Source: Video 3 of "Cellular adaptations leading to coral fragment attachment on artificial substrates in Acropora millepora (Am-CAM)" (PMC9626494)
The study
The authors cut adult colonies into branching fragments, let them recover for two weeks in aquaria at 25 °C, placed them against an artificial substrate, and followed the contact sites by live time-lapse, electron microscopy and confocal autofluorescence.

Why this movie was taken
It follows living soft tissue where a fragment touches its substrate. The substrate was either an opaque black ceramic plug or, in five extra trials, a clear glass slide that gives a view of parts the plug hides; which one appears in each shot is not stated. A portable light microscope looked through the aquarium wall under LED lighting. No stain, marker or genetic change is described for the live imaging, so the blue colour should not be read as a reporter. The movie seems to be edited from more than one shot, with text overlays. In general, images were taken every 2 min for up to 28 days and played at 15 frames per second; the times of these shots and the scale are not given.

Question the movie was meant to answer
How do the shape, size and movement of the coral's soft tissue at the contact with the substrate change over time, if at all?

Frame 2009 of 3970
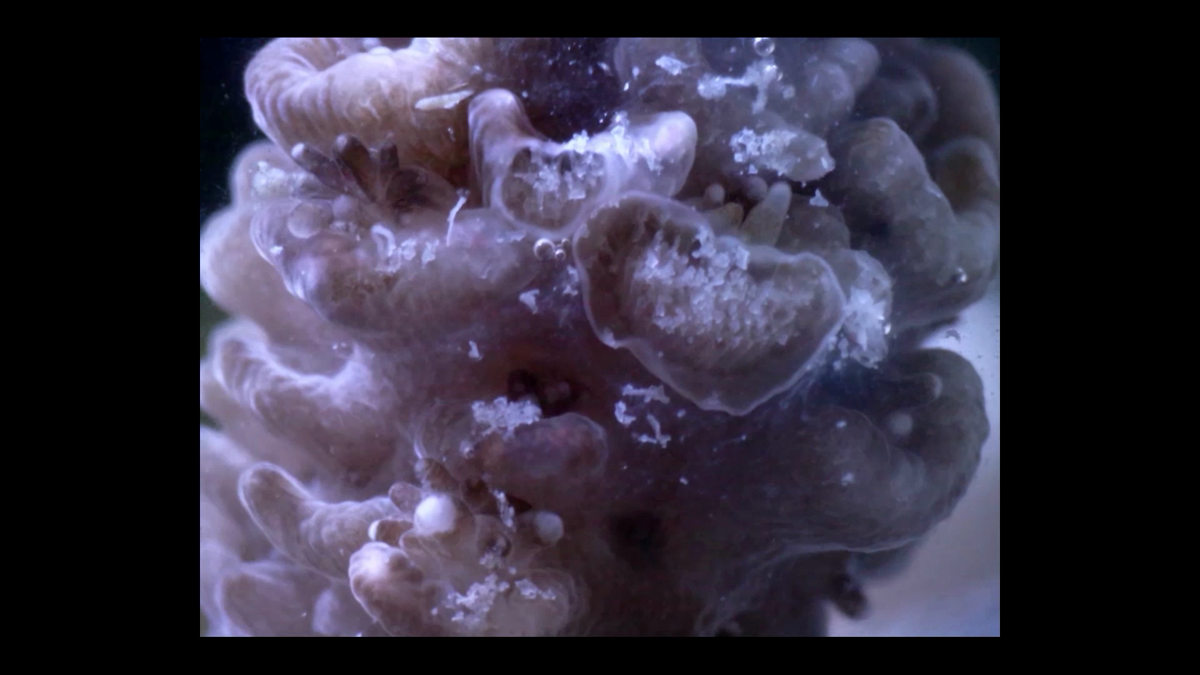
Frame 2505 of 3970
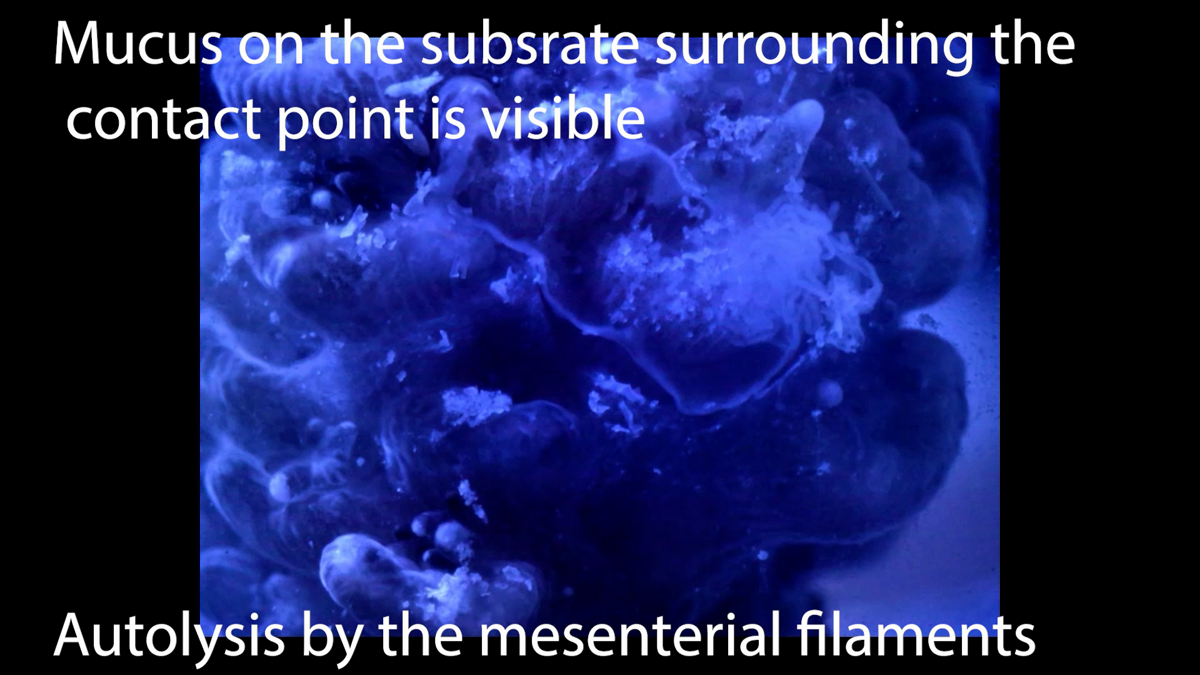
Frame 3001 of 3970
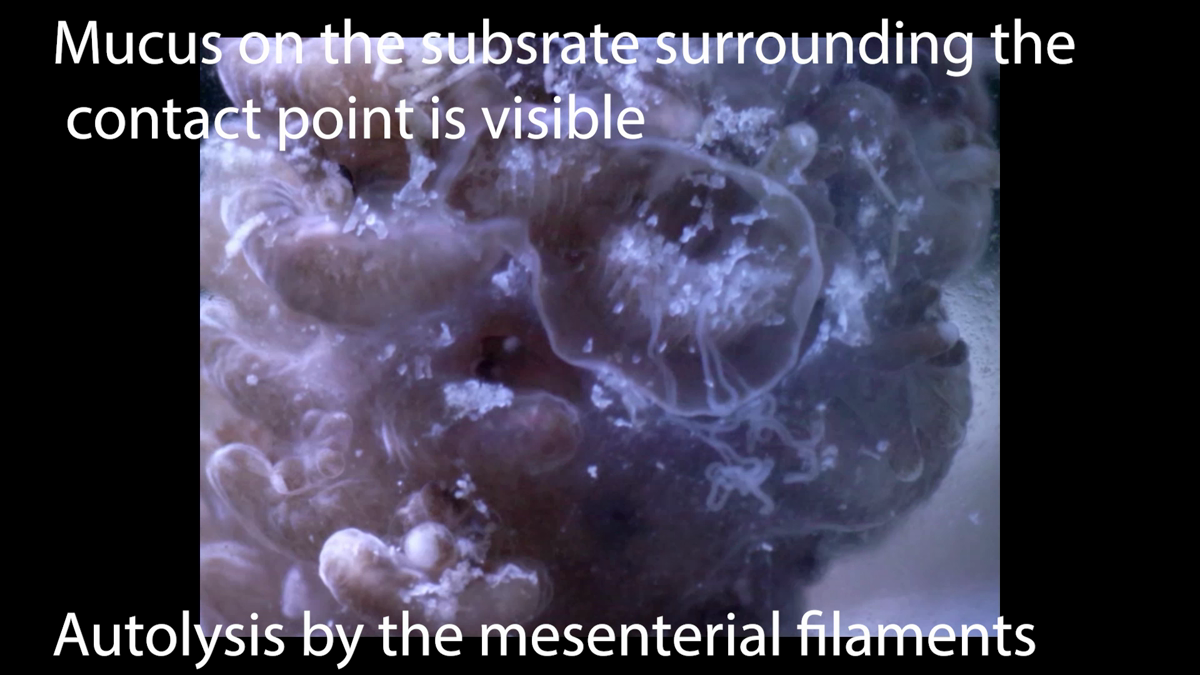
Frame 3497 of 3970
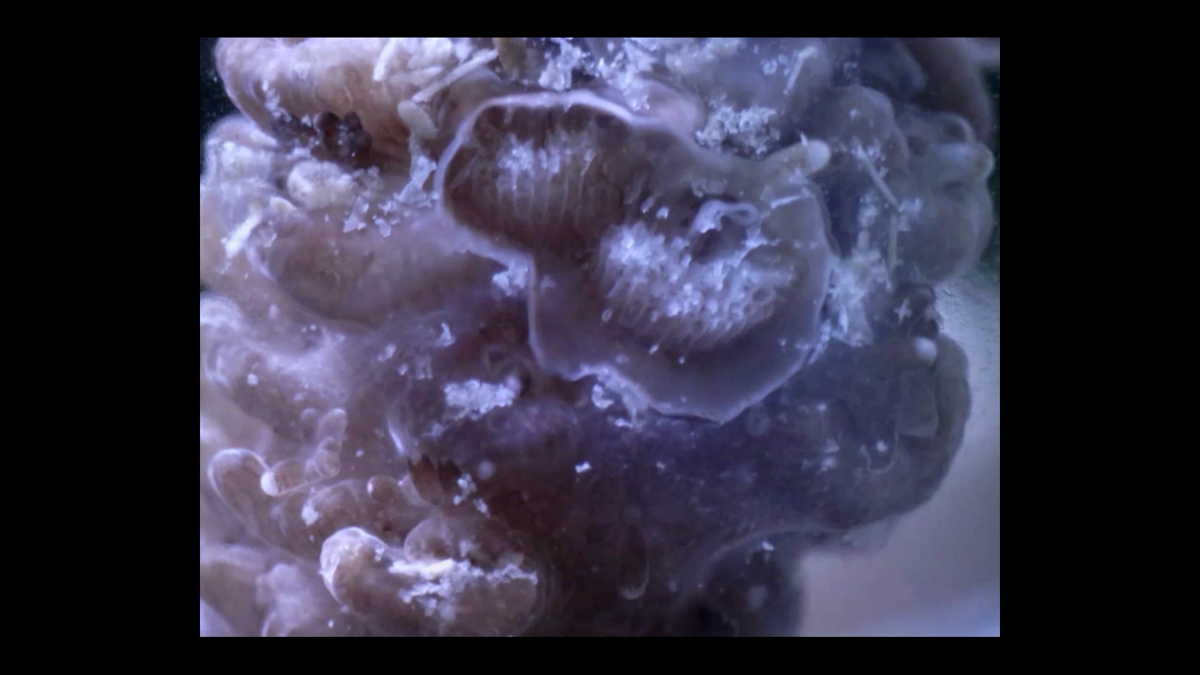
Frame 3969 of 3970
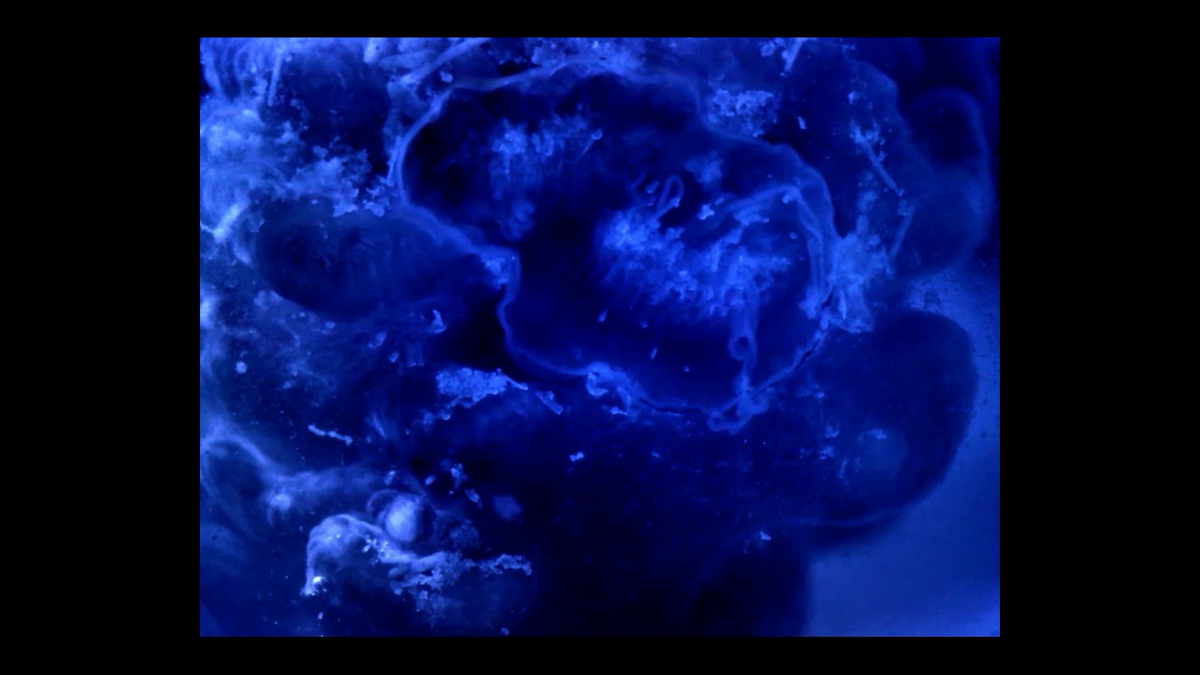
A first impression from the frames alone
Filaments leave repeatedly through the same short stretch of rim, suggesting a reusable exit. Seen: filaments cross or coil at the lower rim at 2268, 2948, 3001, 3062, 3175, 3742, 3855 and 3969, across several light cycles, although much of the rim is equally close to the wound. Between outbreaks the rim there looks continuous (2721, 2835, 3402, 3515). Known: anthozoans can push filaments through the body wall by temporary openings. Inference: this arc may keep a weak seal, pore or preferred canal route that closes and reopens without the contact failing. Some coils at 3742 could come from the adjacent polyp's mouth.

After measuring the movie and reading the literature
Coral threads favour one edge; clip repeats
Digestive threads of one coral slipped out along the lower edge of its attached tissue in three of five separate outbreak periods, but the exits were spread along a broad arc, threads also left elsewhere, and one apparent repeat is the same footage shown twice.

What is missing comes first: no opening is resolved, no tissue was fixed during or after an outbreak, and single strands were not traced in the original frames. The deposited movie cannot supply these. One test could be run, whether exits keep a position, and it went against a fixed exit.

The coral's tissue forms a sheet with a bright rim around an exposed wound, pressed on what looks like glass. Strands can be followed from the wound, across the lower rim and into coils outside. Sustained outbreaks through the lower arc begin at three of five independent blue-light phases (2199, 2857, 3683). Change just outside the arc was about three to eleven times the quiet level in these episodes. At 2549 a strand only reaches the rim; at 3368 strands leave by the left notch.

Several results weaken the claim of one short stretch. The movie is edited with a repeat: about 2857-3102 returns as about 3116-3361, with matching motion in 32 of 36 sampled pairs. Frame 3175 is therefore old footage, and 2948, 3001 and 3062 are one outbreak. Flanking sectors are quiet in only one of three episodes; in the first, the whole rim is active. Main positions differ: near 80 degrees, then near 54 and 105-110, then 45, then a spread over 20-120 that later narrows to 20-80. The 105-110 track may include a static feature. Threads also leave at the left notch and the upper-right corner, and neighbouring polyps probably add to the late coils.

The quiet comparison is partly circular, since two of three quiet blocks set the baseline. An earlier measure missed visible outbreaks and was dropped.

A leaky, weakly anchored lip facing the wound explains this most simply. That is inference. The source paper already reports temporary cinclide-like openings at the distal edge with several filaments, and weak anchoring that can give way during mass deployment. Figures 1-6 and the supplement were seen; Figures 7-10 were not opened before the call budget ended. None of the material read maps exits or reports reuse. Movie 2, the one of four others that helps, shows lasting exit places within one phase, without closing and reopening. In anemones, acontia are ejected through cinclides and retracted.

What remains new is small: in one sheet, the same broad side was used in three of five phases. Whether a weak place persists, closes and reopens is untested.

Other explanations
1. Temporary cinclide-like openings through the body wall at the distal edge, as the source paper describes (about 30%). For: several filaments together, corkscrewed bundles. Against: no opening resolved here.
2. One reusable pore, weak point or canal route (about 8%). For: lower arc used in 3 of 5 phases. Against: main positions differ (tip near 80 deg by hand; about 54 and 105-110; about 45; then a spread of 20-120), the rim advances and reshapes between episodes, and other exits are used.
3. Geometry: the strands simply take the side the wound faces, with debris beside the right rim and at about 110-145 deg limiting other routes. Not separable from the leaky lip; distance from wound to rim was not measured.
4. Repeated footage: explains 3116-3361 only.
5. Neighbouring polyps' filaments lying over the rim: likely part of 2556-2563 and of the coil mass at 3683-3790, so the outside-rim ratios there are partly contaminated; strands inside the sheet also meet the rim at 3711, 3725 and 3781.
6. Camera shifts near 2192, 2750 and 3914: removed by registration to grains; they do not coincide with the whole pattern.

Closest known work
Nearest: PMC9626494 (source; passages opened): temporary openings at the distal edge with several filaments. Same phenomenon. Left as new: only that in one sheet the lower arc is used in 3 of 5 blue phases, at shifting positions. PMC12567118 (passages opened): attachment in two other corals, with filaments at a sealed contact; no reuse seen in the passages read. PMC5322752 (passages opened): acontia ejected through cinclides and retracted for reuse in an anemone; reuse there is of the threads, not shown for a tissue-glass lip. PMC3145771 (abstract only): motile structures in Montipora canals; not about exits. The search covered open papers only, so older work on filament extrusion may be missed.

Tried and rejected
The first inside-and-outside joint score failed its positive control: it found 0-5% occupancy in the lower sectors during outbreaks visible by eye, because its threshold was set by static features. I replaced it with frame-to-frame change, so the measure was chosen after seeing the events. Automatic rim tracing failed for 2199-2262 and the next epoch's rim was used, so angles there are weak. The rim was interpolated across debris at 103-148 deg. The Movie 2 plot is affected by illumination change. The exact replay lag is not fixed because every seventh frame was decoded. My earlier wording that flanks were silent in all three episodes was wrong and is withdrawn.

